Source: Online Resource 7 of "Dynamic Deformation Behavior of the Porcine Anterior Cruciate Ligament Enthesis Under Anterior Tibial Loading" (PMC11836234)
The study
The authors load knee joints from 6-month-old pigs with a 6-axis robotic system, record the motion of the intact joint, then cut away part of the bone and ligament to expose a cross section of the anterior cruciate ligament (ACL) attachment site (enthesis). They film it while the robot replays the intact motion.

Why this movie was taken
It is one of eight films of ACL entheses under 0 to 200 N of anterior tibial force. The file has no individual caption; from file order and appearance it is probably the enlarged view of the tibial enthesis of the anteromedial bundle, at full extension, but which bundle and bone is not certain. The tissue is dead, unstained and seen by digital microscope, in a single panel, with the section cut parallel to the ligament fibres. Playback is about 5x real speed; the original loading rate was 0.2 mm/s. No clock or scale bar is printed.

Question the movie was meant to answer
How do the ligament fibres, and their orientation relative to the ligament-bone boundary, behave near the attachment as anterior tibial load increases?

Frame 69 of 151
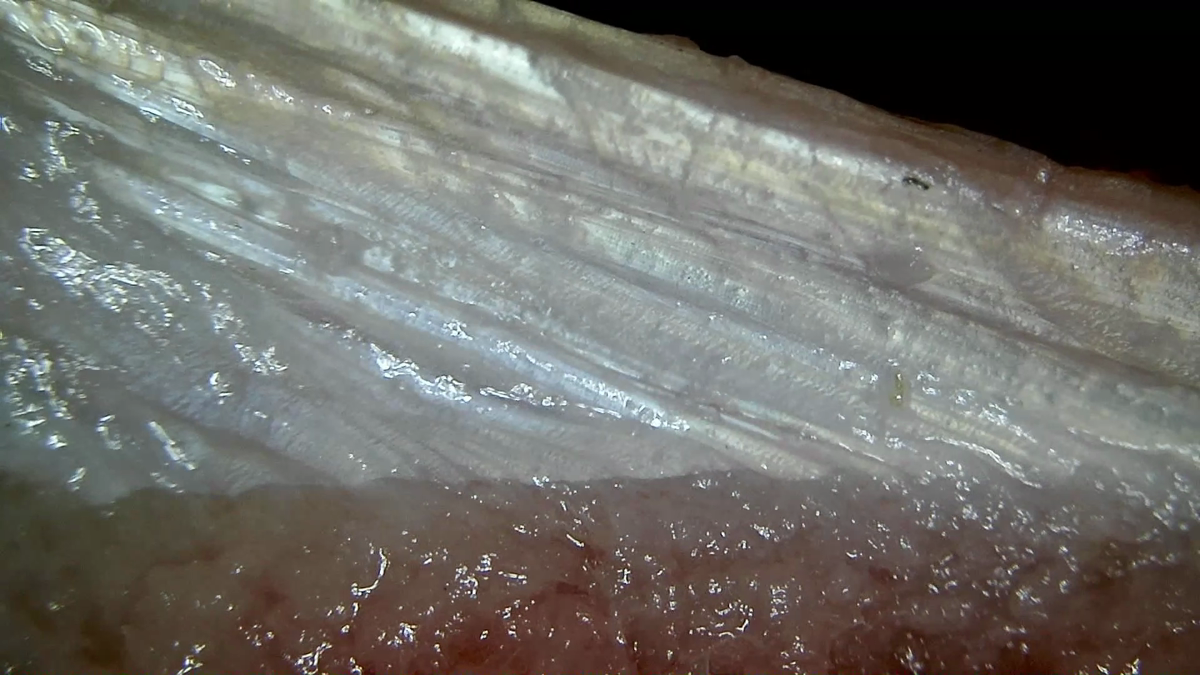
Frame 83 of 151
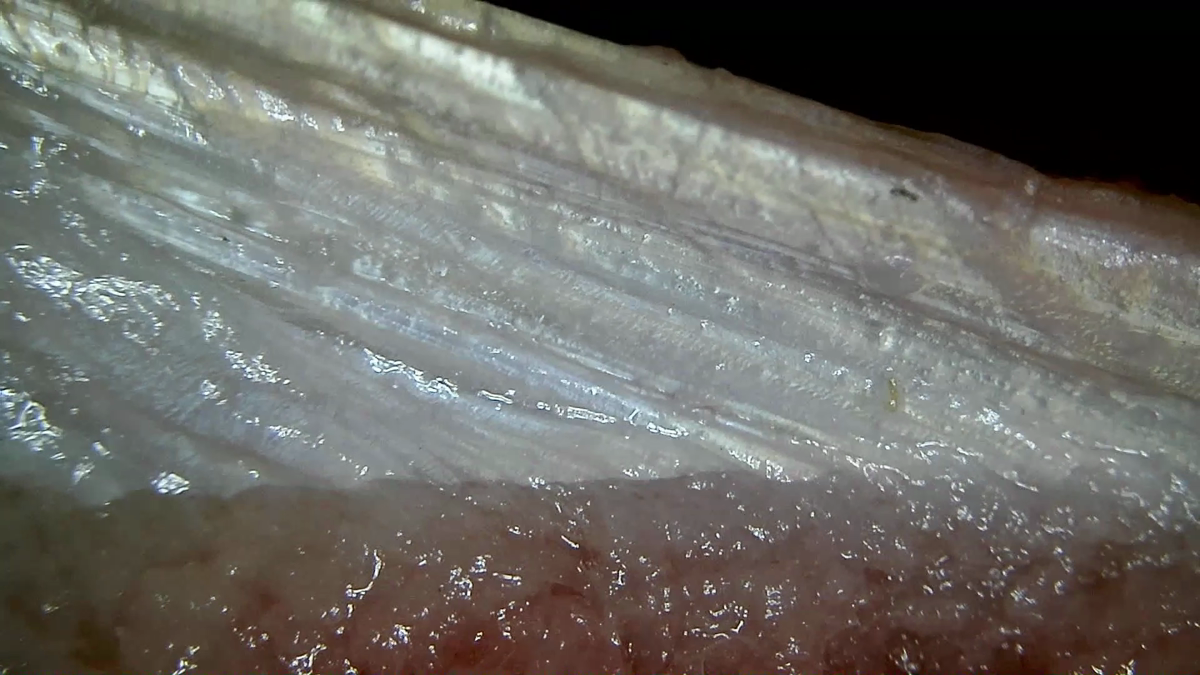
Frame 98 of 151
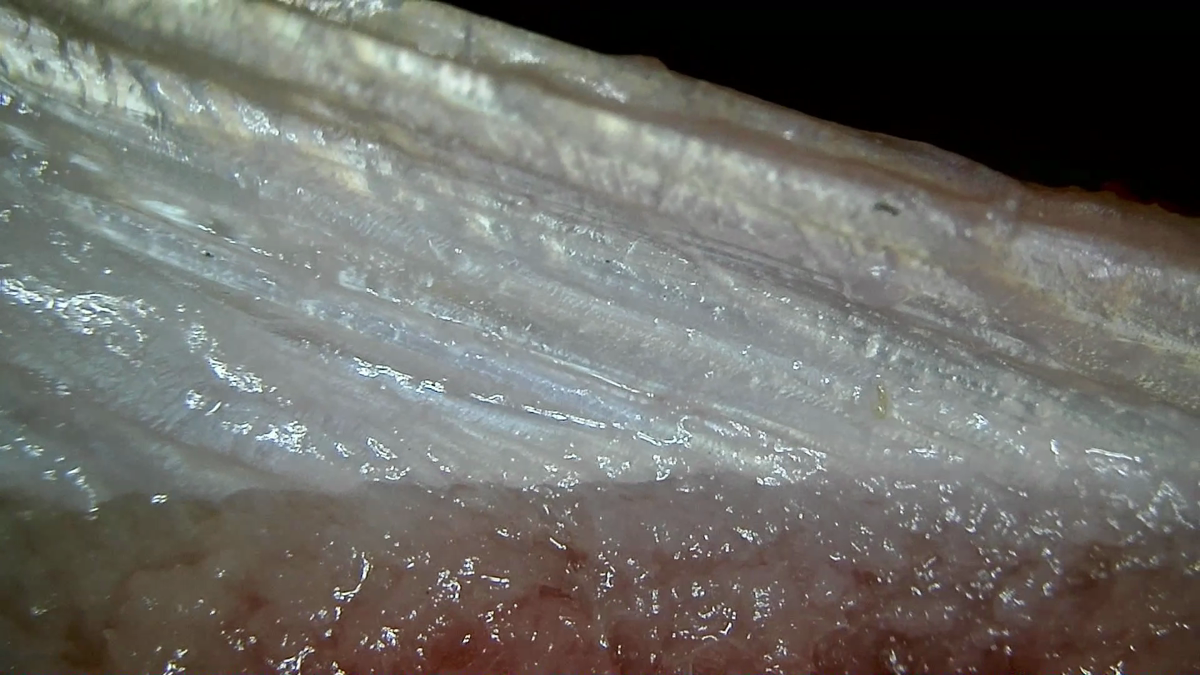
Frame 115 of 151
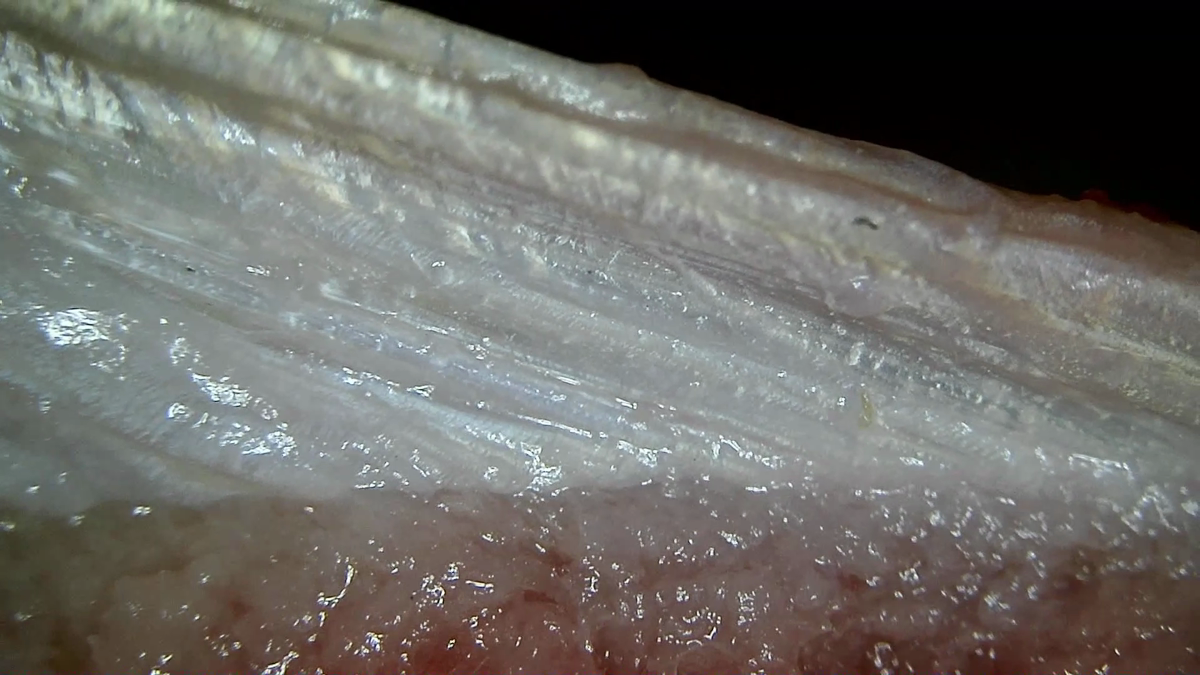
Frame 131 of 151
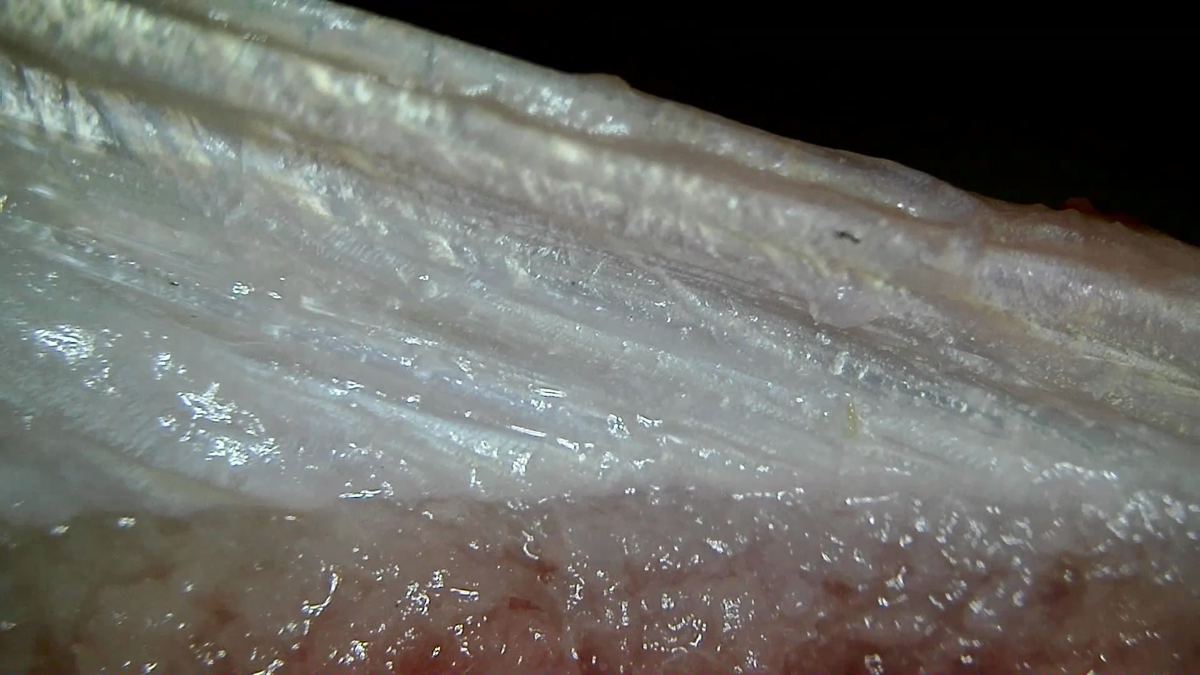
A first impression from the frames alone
The bundle may roll about its long axis, with upper layers changing depth relative to deep ones. Seen: from about frame 73 the upper layers and the free-edge mark lose fine detail while the deep fascicles near the lower mark stay sharp. Over the same period the free-edge and lower marks close on each other, and more of the outer covering comes into view with a deepening groove beneath it. Inference: selective defocus, foreshortening between layers and exposure of the outer face would all follow from axial rotation of the bundle. The apparent narrowing of about an eighth could then be partly or wholly rotation instead of lateral compaction. Known: ACL bundles are twisted and wrap around each other, so tension could produce torque. A real roll would be a mode of fibre reorientation that an in-plane angle measurement misses; simple tilt of the cut specimen is the main rival.

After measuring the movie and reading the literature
Loaded ligament's upper edge seems to turn
In one film of a loaded pig knee ligament, the upper edge goes out of focus, the cut face beneath it looks narrower and more of the outer side appears, which fits the upper strands turning out of the filmed plane, although the film has no depth measurement to prove it.

No depth was recorded, so what follows is a reading of a flat film of one specimen, and the full pattern repeats in 0 of 5 other films.

A ligament cut lengthwise and filmed flat-on should, if it only stretches, stay in the plane of the film. Here the upper edge does not look as if it does. Texture round the black edge mark loses about two thirds of its fine detail between frames 1 and 81, and the mark's outline softens by half, while the deep yellow mark and the middle of the bone stay sharp until near the end. The gap between the marks across the fibres first grows from 197 to 207 px, then falls to 171 px. As it closes, the distance from the black mark to the silhouette grows from 59 to 89 px, with a groove and outer strip coming into view. The tracked outer strip itself does not widen, so this is fresh surface coming round the edge.

The narrowing is uneven. In 19 of 19 columns of tracked points the upper band narrows, and more than the band below: -20% against +4.5% over the film. The bone's fitted scale grows by about 1%. These facts favour the upper strands turning relative to bone and middle strands. If no compaction took place, about 37 degrees would be needed; that number is only a conversion.

Several measurements pull the other way. After frame 61 the deepest band narrows by 12.6%, close to the upper band's 15.5%, so compaction or a more general roll contributes. Right-hand bone and some deep texture soften late, so a slight tilt is likely. In the other films, MOESM5 shows edge narrowing with blur, MOESM3 shows an outer strand emerging without blur, and MOESM2, 6 and 8 show neither.

Cause is untested. The replayed motion may twist the ligament; equally, half of it was peeled away from this face, leaving the edge less supported.

The paper does not mention roll. It measures angles only where surfaces stay in the section, defines them in two dimensions (Fig. 3), and plots flat tibial angles (Fig. 6). Its Fig. 5e,f prints this specimen with the outer strip visible at 200 N. Seven searches found no matching report. Since twisting of ACL bundles is established, this is a modest case and mainly a caution about flat-section angles near a free edge.

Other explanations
1. Rolling of the whole bundle as one body: 12%. For: the deepest band narrows 12.6% after frame 61. Against: middle band only 4.7%, and all bands differ; unequal starting slopes could still produce this.
2. Lateral compaction (fluid loss, Poisson effect) with ordinary lifting out of focus: 15% as the main cause, likely as a contributor. For: deep narrowing too. Against: new outer surface appears as the face narrows.
3. Rigid tilt of bone and ligament together: 8%. Some tilt is likely, as right bone blurs late. Against: bone scale rises 0.6-1.1%. Tilt under about 10 deg would foreshorten bone less than 1.5% and is not excluded; bone tracking partly uses wet highlights.
4. Surface fluid or loose flap at the cut edge: 4%. Beads and a translucent lobe are present.
5. Global refocus or film artefact: 1%. Yellow mark and mid bone stay sharp while the edge blurs.

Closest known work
Nearest paper opened: PMC11836234 (the source). Same specimen, same 0 and 200 N states, in-plane angle and crimp loss. New here: measured edge defocus, uneven narrowing and exposure of the outer side, none of which it describes.
Not opened, search openings only: PMC4611027 (flat human ACL midsubstance, C-shaped tibial insertion; static anatomy); PMC4611008 (ribbon-like ACL near femur; static anatomy); PMC9598659 (ACL finite-element model under anterior load and tibial torque; stress); PMC5582123 (helical fascicle model of tendon). An ID given in my first version, PMC5606738, came from no search and is withdrawn.
That ACL bundles twist around one another with joint position is established knowledge. Seven searches showed no report of load-driven edge roll in a sectioned ACL attachment; openly licensed titles and abstracts only.

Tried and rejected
Rigid bone tilt as sole cause; whole-frame focus loss; uniform narrowing. 'Deep fascicles do not narrow', claimed in my first version, is withdrawn: from the peak the deepest band narrows 12.6%. Widening of the tracked outer strip was not found. Focus profile for towards or away was inconclusive. Early patches 'free' and 'lower' lay just off the pigment marks and were replaced. A check returned nothing; its comparison was rerun in a check.

